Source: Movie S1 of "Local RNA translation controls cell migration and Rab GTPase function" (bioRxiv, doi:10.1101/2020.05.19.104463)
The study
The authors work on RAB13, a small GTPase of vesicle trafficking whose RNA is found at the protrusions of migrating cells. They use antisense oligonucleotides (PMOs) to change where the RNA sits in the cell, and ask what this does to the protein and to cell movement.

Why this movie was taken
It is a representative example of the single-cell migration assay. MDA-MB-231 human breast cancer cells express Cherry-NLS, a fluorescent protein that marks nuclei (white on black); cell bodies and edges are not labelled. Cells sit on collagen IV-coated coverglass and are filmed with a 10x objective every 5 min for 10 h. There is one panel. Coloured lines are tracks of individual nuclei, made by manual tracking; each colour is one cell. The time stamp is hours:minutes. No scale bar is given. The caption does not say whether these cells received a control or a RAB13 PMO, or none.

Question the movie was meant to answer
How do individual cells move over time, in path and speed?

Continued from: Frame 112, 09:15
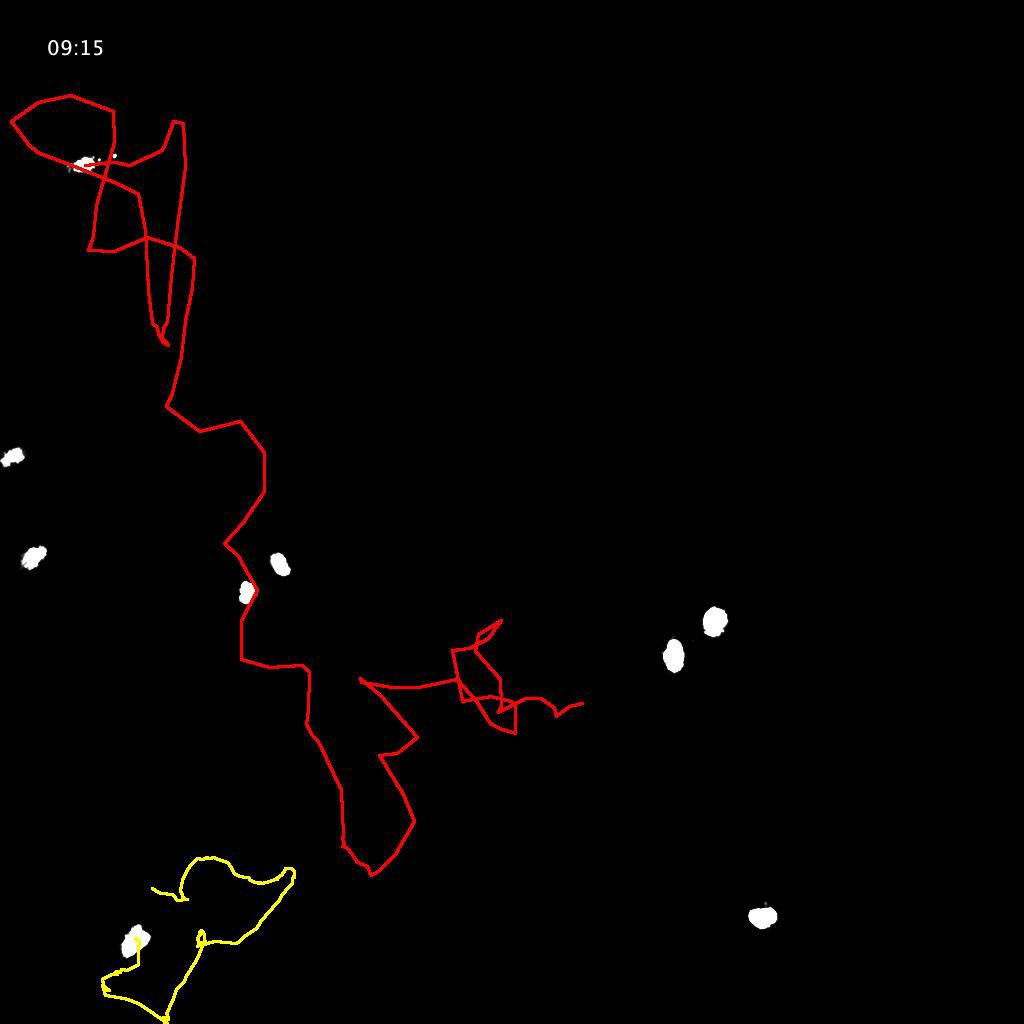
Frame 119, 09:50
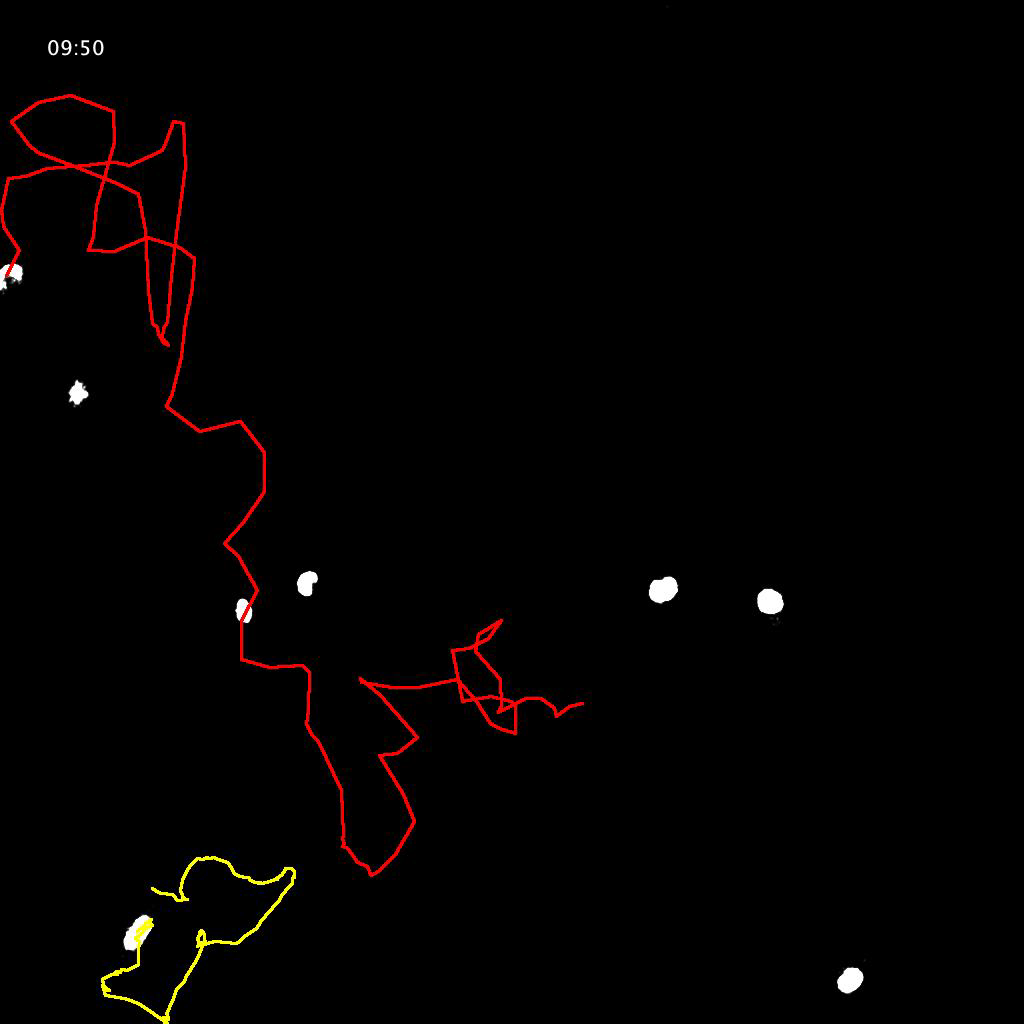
Both presumed sister pairs are moving apart, as expected once daughters have re-spread and rebuilt separate fronts. The centre-right sisters diverge from under two to nearly four nuclear lengths, one moving upward, fastest at 09:30-09:40, the other rightward. The far-left cell's daughters separate more slowly, to about two and a half lengths, one nucleus becoming notched. Either contact repulsion or independent polarity could drive this.

The cell that left the centre-right trio continues rightward and upward until 09:30, then curves down and back left with no visible neighbour near. Its turn therefore looks spontaneous, so contact is not needed to explain its changes of heading.

The central cell runs left to the field edge, turns downward, slips mostly out of view near 09:40 and returns with a notched nucleus. At the left edge, one untracked cell leaves while the other runs up-right about three lengths, then stalls.

The lower-left cell only shuttles along its elongating nucleus, perhaps because opposing protrusions compete.

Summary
MDA-MB-231 cells crawl singly; in such cells actin protrusions, integrin grip on collagen IV and actomyosin contraction move the nucleus, the only part Cherry-NLS shows. Over 10 h, cells alternate between pausing and running, and each renews its own heading. By 00:25 five of seven tracked cells are moving while two dither; both later run, so slow and fast are passing states. The upper cell bends smoothly until it leaves after 03:05. The central cell turns sharply and zigzags, with straighter runs after about 05:45, probably as successive protrusions take over. The lower-left cell moves in short runs and long stalls. Cells that meet respond variously: two slide past each other at 01:50, one turns aside at a distance near 04:45, and two stay together near 07:00. Similar turns occur alone, so contact repulsion is unproven. Mitosis probably interrupts migration: signals become round discs and then pairs, in the middle-left cell by 05:10, and in the far-left and a centre-right cell by 08:10. Sisters at both later sites are separating by 09:50.

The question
The movie answers it partly. Paths are clear: movement is persistent over minutes to a few hours, then redirected by gradual bends or abrupt turns (03:00, 06:25). By 09:50 the central cell has travelled roughly four times its net displacement, while the lower-left cell has looped back to about one nuclear length from its start. Speed is only relative, because there is no scale bar. The central cell covers about 3 to 13 nuclear lengths per hour and the lower-left only about 1 to 3. The fastest 5-min steps are about two nuclear lengths for the central cell (08:25-08:30) and two and a half for an untracked cell (08:45-08:50). Only two tracks last nearly throughout; the others end by field exit or presumed division. Because treatment is unstated and edges and RAB13 are unseen, the movie says nothing about RAB13.

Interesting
First, cells appear to stall, round and divide, then sisters move apart (07:20-09:50). Division could lower measured speed and reset polarity. I am fairly confident of division, less so of repolarisation; imaging Cherry-NLS with a chromatin marker and a membrane marker would test both.

Second, cells differ in turning style: the upper cell bends smoothly, whereas the central cell mostly kinks. This could reflect one biased front versus competing protrusions. The difference is visible, but with so few cells the cause is a guess. The study's Lifeact movie shows one cell with protrusions on several sides at once, so competition is plausible; Lifeact imaging with turning-angle statistics across many cells could test it.

Third, nuclear outlines change while cells move, and small Cherry-NLS bodies accompany some nuclei, such as the central cell's (03:20, 06:25). Elongation and realignment probably reflect cytoskeletal load, but some notches and fragments are dim signal below the display's cutoff (03:10, 05:45). The bodies may be micronuclei. Confidence is moderate for load and low for micronuclei; myosin inhibition, and unsaturated imaging with DNA and lamin markers, would test these.

